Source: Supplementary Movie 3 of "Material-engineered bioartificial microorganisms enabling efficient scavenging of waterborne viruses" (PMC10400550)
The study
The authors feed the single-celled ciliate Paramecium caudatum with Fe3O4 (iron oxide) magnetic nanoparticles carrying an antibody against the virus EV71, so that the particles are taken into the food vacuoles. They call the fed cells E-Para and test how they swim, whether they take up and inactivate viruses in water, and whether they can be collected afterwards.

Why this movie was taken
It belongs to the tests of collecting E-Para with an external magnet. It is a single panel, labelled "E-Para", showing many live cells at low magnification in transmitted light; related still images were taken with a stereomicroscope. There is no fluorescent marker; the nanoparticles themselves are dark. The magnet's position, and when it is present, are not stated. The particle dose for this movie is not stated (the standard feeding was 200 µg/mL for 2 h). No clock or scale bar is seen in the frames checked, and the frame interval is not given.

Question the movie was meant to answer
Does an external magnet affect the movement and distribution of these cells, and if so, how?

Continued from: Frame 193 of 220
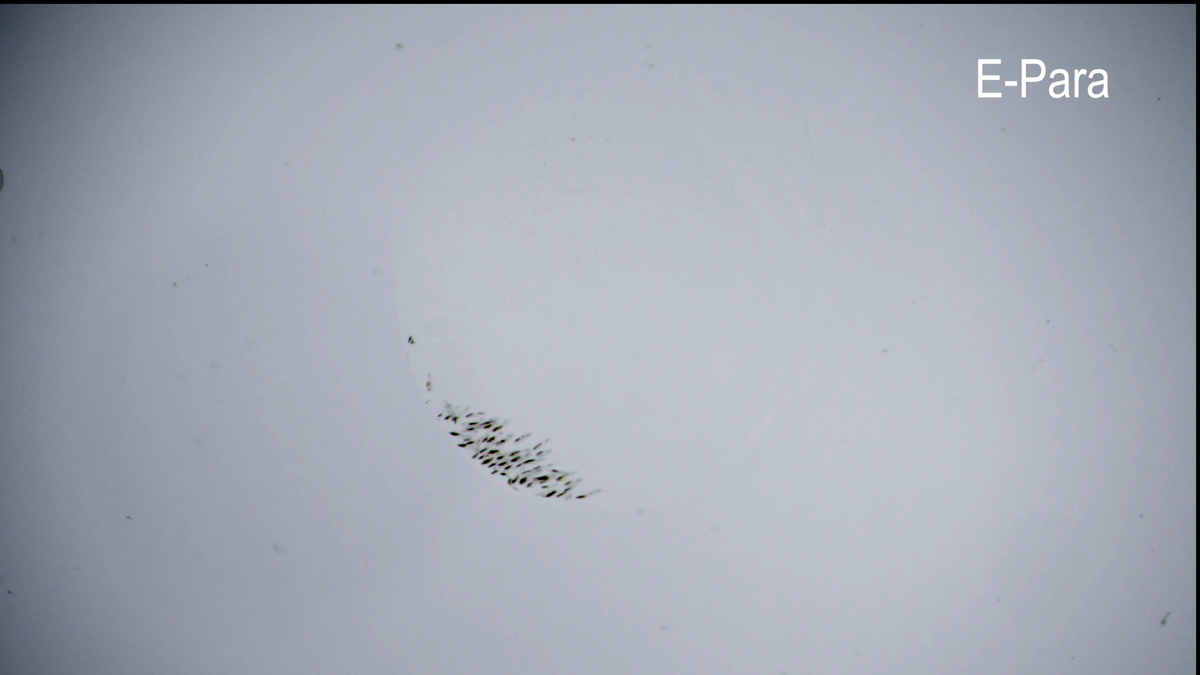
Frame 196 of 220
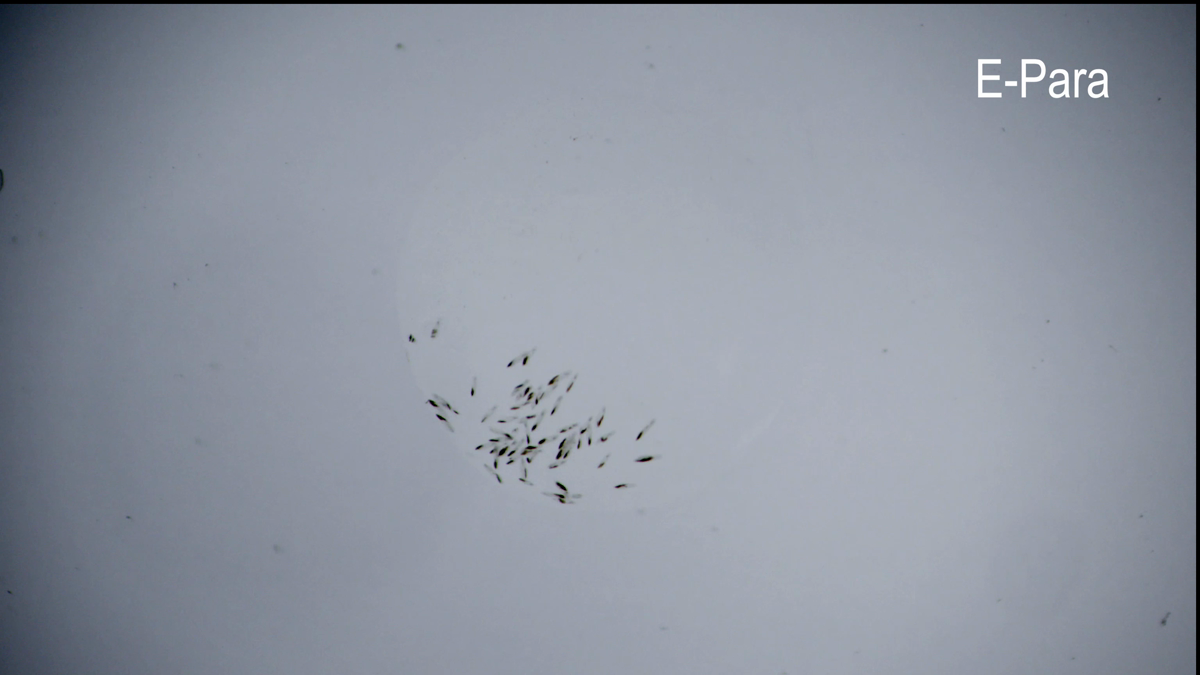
The fed cells now leave the rim and spread several cell lengths into open water, so the second capture is reversible too. As in the first release, the leading cells advance with the pale end first and the dark end behind, so the dark cargo probably lies toward the rear and the dark-end-first approach to the magnet was probably tail-first towing. Backward swimming by ciliary reversal remains possible, but in Paramecium it is usually brief (PMC9946239). Forward thrust would then carry released cells away from the rim without any need to turn round first, which fits how quickly the band opens.

The shared diagonal is partly lost. Cells in the upper and outer spread remain roughly parallel, whereas those near the rim lie across one another or along the edge. The unseen field's torque has probably faded enough for cilia and contacts to redirect cells. The pale cell travels up the rim and beside the compact dark cell, which stays essentially in place, perhaps inactive or dragging on the surface.

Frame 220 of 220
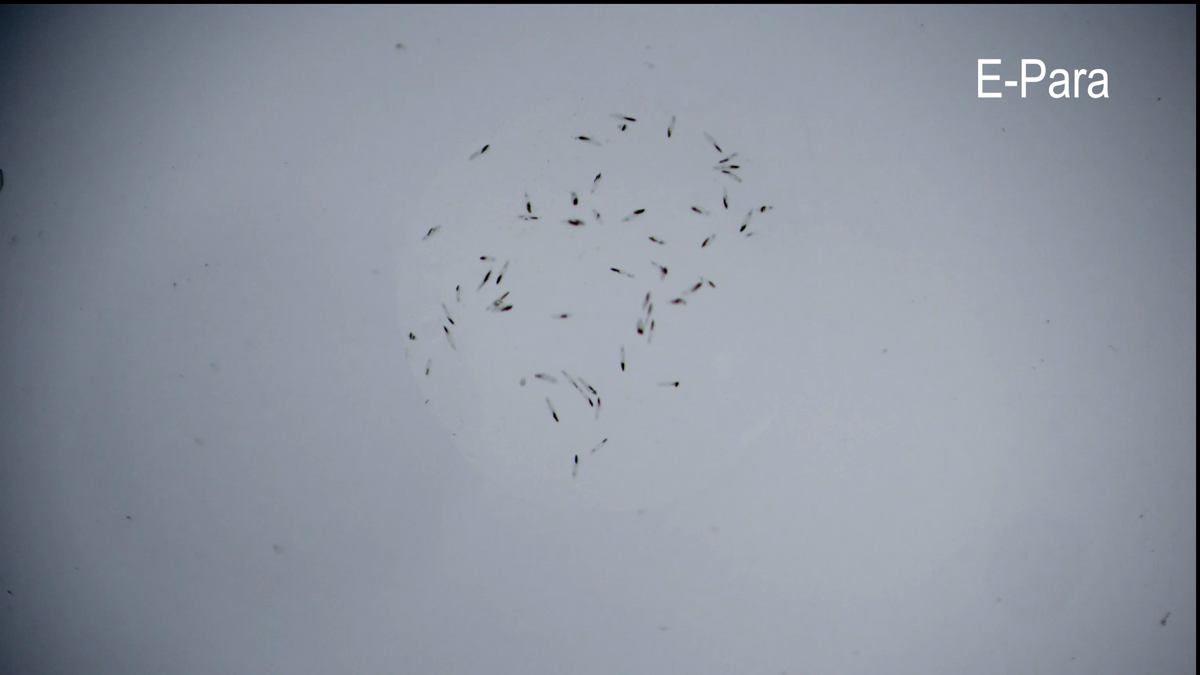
The fed cells swim freely again and reoccupy the drop, so neither capture has visibly cost them their motility. They spread fast at first, and by about frame 208 some have reached the far rim. Drag would leave passive cells in place, and the compact dark cell does just that, staying within a pixel or so of where it was released; the others' range therefore points to ciliary thrust, and the compact cell's earlier travel to magnetic towing.

A weak common axis survives the release, swings steadily toward a steeper direction over frames 200–208, and is gone by about frame 212. A fading residual field whose direction changes as the magnet is carried off would do this, although a shared swimming front could contribute.

Dark ends persist, so cells have kept their dark cargo. As headings scatter, about five in six moving cells still lead with the pale end, so the link between pale end and front belongs to the cells and not to one field direction. The minority that lead with the dark end may be reversing, or may carry their load farther forward.

The final spread is uneven, with the lower far side nearly empty. A small parallel group moves slowly off the lower rim, pale ends inward. A weak field, water flow or natural gathering could contribute.

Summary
Fed Paramecium swim with their cilia while carrying iron oxide, presumably in food vacuoles; a field gradient pulls on this cargo and viscous drag resists. At frame 1 the cells are scattered and unevenly crowded in the drop. At frames 12–13 most swing onto one diagonal but keep swimming both ways along it, mostly pale end first. From about frames 20–22 they are drawn dark end first toward the approaching magnet and pack against the rim, mostly by frame 34. The drop's edge blocks outward travel but allows sliding, so the band follows the magnet along the rim, reversing with it (frames 69–89). After the magnet withdraws, the cells swim pale end first into open water (frames 90–107), turn onto a new axis, and are collected on a second arc as the magnet returns from another side (frames 107–144). That band also tracks the magnet (frames 172–190). After the final withdrawal the cells turn together, leave the rim and disperse in many directions by frame 220. A compact dark body that does not swim stays put when released, so ciliary swimming probably drives the others' recovery. Magnetic capture therefore appears reversible, and the dark cargo is retained.

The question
Yes. The magnet gathers most cells into a dense band at the facing rim and sets where that band lies. The movie shows this clearly: two collections on different arcs (frames 22–53 and 118–144), tracking with reversal (frames 69–89 and 172–190), and dispersal after each withdrawal (frames 90–107 and 193–220). Natural gathering or a one-way current would not follow the magnet like this. Other work also saw magnetite-fed P. caudatum drawn to a drop's edge and held there, with apparently normal ciliary dynamics (PMC5866280).

How it works is partly answered. The field seems to act in two ways: it turns the cells, then at closer range pulls them. Towing is favoured over steered swimming, because cells approach the magnet with the opposite end leading from the one they swim with, and because a non-swimming body is collected too. Backward swimming is not excluded, and without unfed cells near the magnet the role of the cargo is inferred. Without a time or length scale, neither speed nor force can be measured.

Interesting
First, the leading end switches with the magnet. Freely swimming cells lead with the pale end (about three to one before capture, nine to one after the first release, five to one at the end), whereas cells being collected at first lead with the dark end by about five to one. Capture is probably tail-first towing by a rear load. Fairly sure about the switch; less sure that darkness marks iron, because unfed cells in the companion movie are also darkest toward the rear. Imaging iron in cells of known orientation, before and during magnet exposure, would test this.

Second, alignment precedes visible magnet arrival and outlasts its departure (frames 12–20, 107–117 and 193–208). During the first alignment the cells show almost no net drift, so torque may act over a longer range than effective pull. Moderately sure, because the unseen magnet's position is unknown. Compare uniform fields with gradients, using swimming and cilia-arrested cells.

Third, a compact dark body acts as a built-in test of passive towing. It sits still before the magnet arrives (frames 1–22), slides about five cell lengths along the rim into the first band, and stays put after each release (frames 96–116 and 192–220) while its neighbours swim away. It is probably one injured or inactive cell, though its identity inside the first band could not be followed with certainty. Moderately sure of the towing, from one body. Adding immobilised, iron-fed cells to the same drop would separate towing from swimming.

